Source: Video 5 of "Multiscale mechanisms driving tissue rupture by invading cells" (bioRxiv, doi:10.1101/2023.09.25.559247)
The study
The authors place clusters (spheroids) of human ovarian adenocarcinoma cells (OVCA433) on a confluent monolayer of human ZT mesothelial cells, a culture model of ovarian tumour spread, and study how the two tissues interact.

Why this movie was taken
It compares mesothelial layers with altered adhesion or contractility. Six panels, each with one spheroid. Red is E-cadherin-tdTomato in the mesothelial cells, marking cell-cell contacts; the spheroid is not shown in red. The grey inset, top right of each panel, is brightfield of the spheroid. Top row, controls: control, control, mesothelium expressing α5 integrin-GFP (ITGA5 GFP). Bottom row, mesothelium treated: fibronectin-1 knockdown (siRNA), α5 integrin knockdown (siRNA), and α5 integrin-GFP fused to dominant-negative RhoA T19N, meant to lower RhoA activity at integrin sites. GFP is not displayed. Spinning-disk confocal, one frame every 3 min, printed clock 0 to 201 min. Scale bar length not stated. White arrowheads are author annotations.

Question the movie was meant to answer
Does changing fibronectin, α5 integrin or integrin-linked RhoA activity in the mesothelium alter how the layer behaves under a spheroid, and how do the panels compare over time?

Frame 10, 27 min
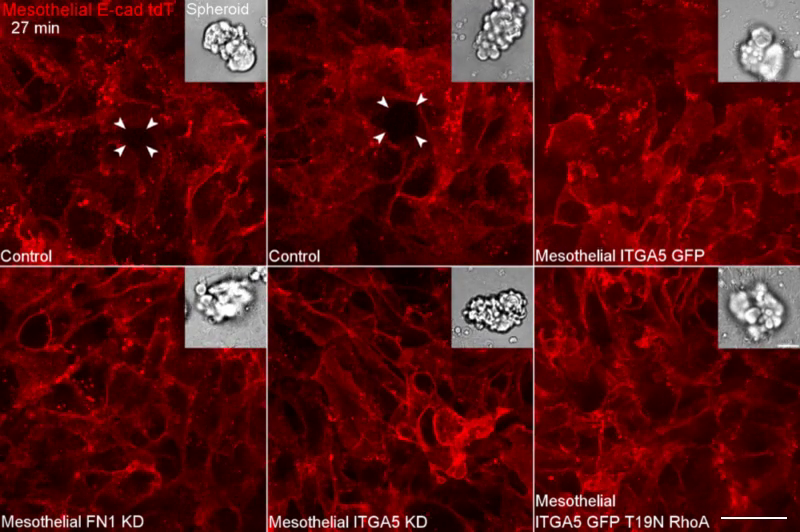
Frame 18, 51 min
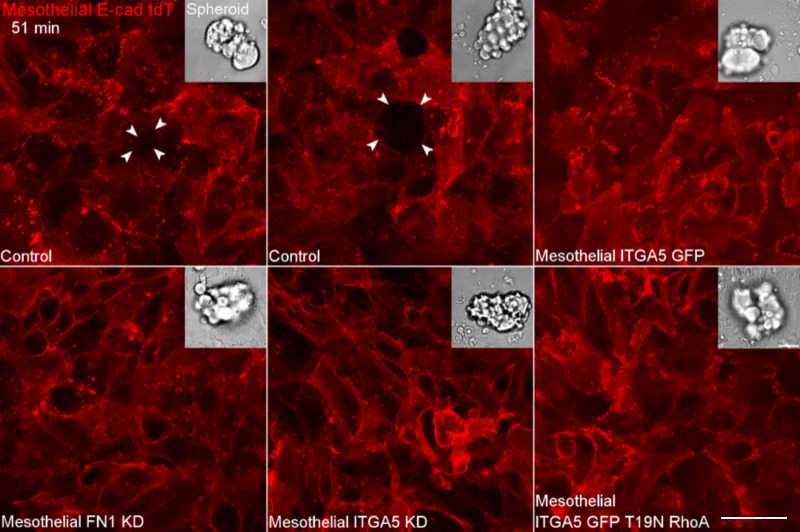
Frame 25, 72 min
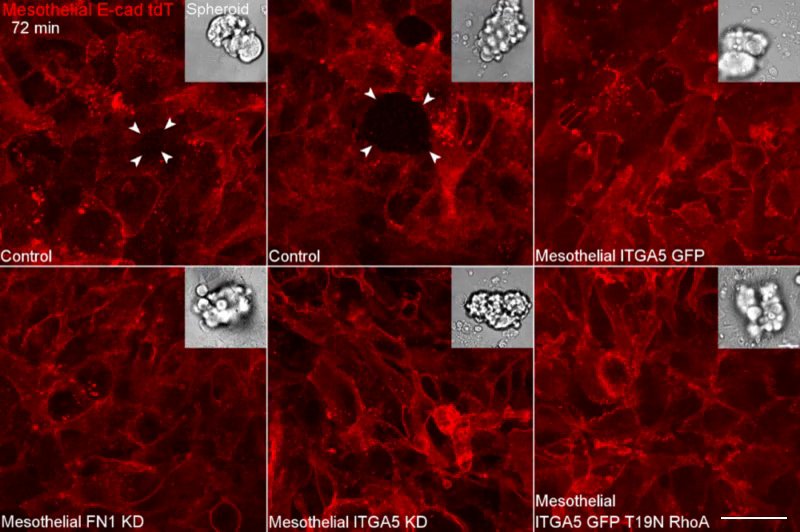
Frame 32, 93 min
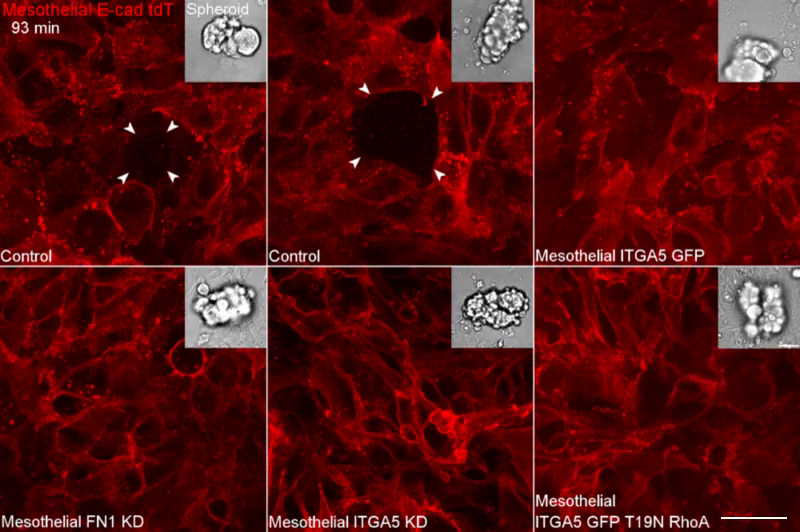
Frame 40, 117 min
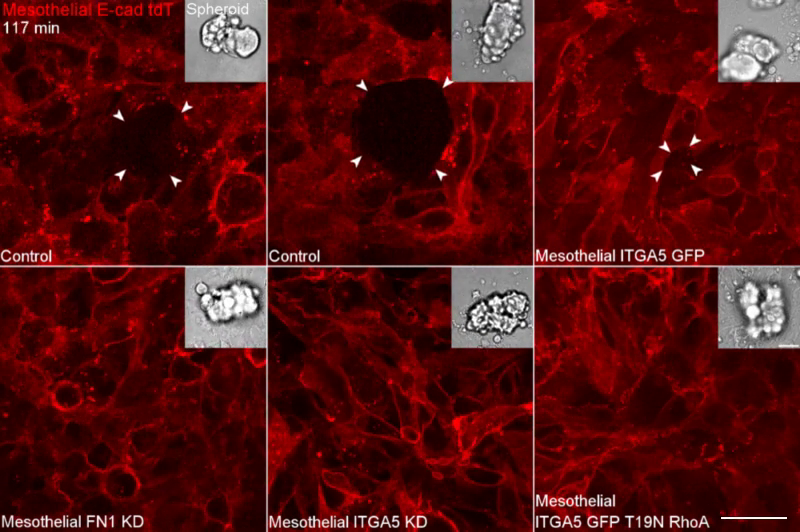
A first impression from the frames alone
Small gaps stall before expanding, so starting an opening and growing it look like separate steps. Seen: the first control has a small, faint opening by 6-9 min that stays nearly static until about 78 min, then enlarges steadily. The α5-GFP gap is marked from 96 min, stays small until about 126 min, then widens and rounds. The second control widens with no such pause. Inference: losing one contact is not enough; growth may need a second event such as loss of anchorage, a critical gap size, or activated contraction. If so, α5, fibronectin and RhoA could act on either step, and endpoint hole area would hide which.

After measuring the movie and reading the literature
One small tissue gap paused before growing
Under one tumour-cell cluster, a small dark gap in the lining layer stayed about the same size for roughly 45 minutes before growing, but only one of seven gaps traced clearly did this, so the movies do not show that starting and growing a gap are separate steps.

When an ovarian tumour spheroid settles on a mesothelial layer, the lining cells are pulled apart and a hole opens. The first reader saw two gaps stay small before expanding and proposed that starting and growing a gap are separate steps. The tests that could decide this, depth imaging of the paused gap and growth curves over many spheroids, cannot be made from these files.

One of the two pauses is real. In the first control the dark area grew to about 400-500 px by 27 min, hardly changed until about 70 min, then grew past 10,000 px. A two-slope fit is preferred at every threshold and on the authors' arrowheads, breaking at 66-75 min. At the loosest threshold the gap crept up during the pause, and once its outline barely overlapped the previous frame.

The α5-GFP gap does not stall. Its arrowheaded area rises fourfold between 96 and 126 min, and its linear growth is at least as fast then as later. The second control grows from the outset but has its own short slow spell near 36-48 min.

Across seven independent gaps in four movies, a clear early pause appears in one. A Video 2 slit may be a second, but the answer depends on the threshold. Video 4 gap A expands at once and gap B after 6-9 min. Video 3 slows mainly when already large. Video 6's α5-GFP panel is the same recording. A universal critical size is disfavoured, because the second control crossed the paused size within minutes.

Why the one gap paused is untested. It may have been a partial breach: its darkest pixels fell when growth resumed, whereas a similar-sized gap in the second control was already near background, and the authors describe apical-then-basal separation. But the centre of the later, fully open hole returns to the brightness seen in the pause, so I hold this only weakly. Fitful growth with spheroid movement, or misidentification of an ordinary dark region, remain possible.

The paper scores this experiment as the percentage of spheroids invading; in Fig 3 and Supplementary Fig 2, and the passages read, there is no area-over-time plot or mention of a pause. It already shows that invasion rate and clearance size can change separately. Endothelial modelling likewise separates gap opening from gap lifetime and size. What is left as new is one timed pause.

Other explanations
1. Intermittent growth of a true hole, set by spheroid movement or attachment (about 30%). For: slow spells also occur at larger sizes (control 2 at 36-48 min; Video 3 at 66-99 min); the control 1 spheroid moves and rounds. Against: lower central signal just after growth starts. No gap-to-spheroid correlation was tested.
2. An ordinary dark region or transient crack marked as the gap, with the lasting hole opening nearby (about 15%). For: darkness equal to the darkest 1% of the layer; one overlap of 0.29. Against: otherwise mostly continuous masks.
3. Separate initiation and growth steps with a critical size or second trigger, as first proposed (about 10%). For: sharp break in 1 gap. Against: clear in only 1 of 7 gaps; α5-GFP lacks it; control 2 crossed 250-800 px in 12-21 min; Video 4 gap A grew at once.
4. Local focus or display change (about 5%): panel sharpness and median are steady; local focus untested.

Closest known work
Nearest: the source preprint 10.1101/2023.09.25.559247 (opened, passages). Same: staged rupture; whether rupture starts and how large clearance gets dissociate. New here: a timed pause in one gap, 1 of 7.
PMC6497229 (opened, passages): endothelial gap model with HUVEC data; opening frequency treated separately from gap lifetime and size. Differs: no spheroids, no pause-then-expansion found.
PMC8337086 (opened, passages): mesothelial topological defects alter clearance rate by ovarian cancer cells; no single-gap lag found.
PMC12110144 (opened, passages): clearance area at 24 h against spheroid size at 0 h; early growth not followed.
PMC5490010 (not opened, abstract): line tension limits toxin-induced tunnels through endothelial cells.
PMC13469578 (not opened, abstract): model of spontaneous monolayer holes.

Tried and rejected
Video 6 as an independent α5-GFP repeat: same recording. α5-GFP small stage as a stall: rejected by area. Panel-wide focus or display change and repeated frames: no support. Residual signal as proof of partial cover: not accepted, since the later full hole reaches the same level. Knockdown and T19N panels: no gap is marked and none was traced, so they cannot tell which step is blocked. Permissive α5-GFP threshold (captures dark neighbours) and Video 3 green-only high thresholds (merge with nuclei): not relied on.

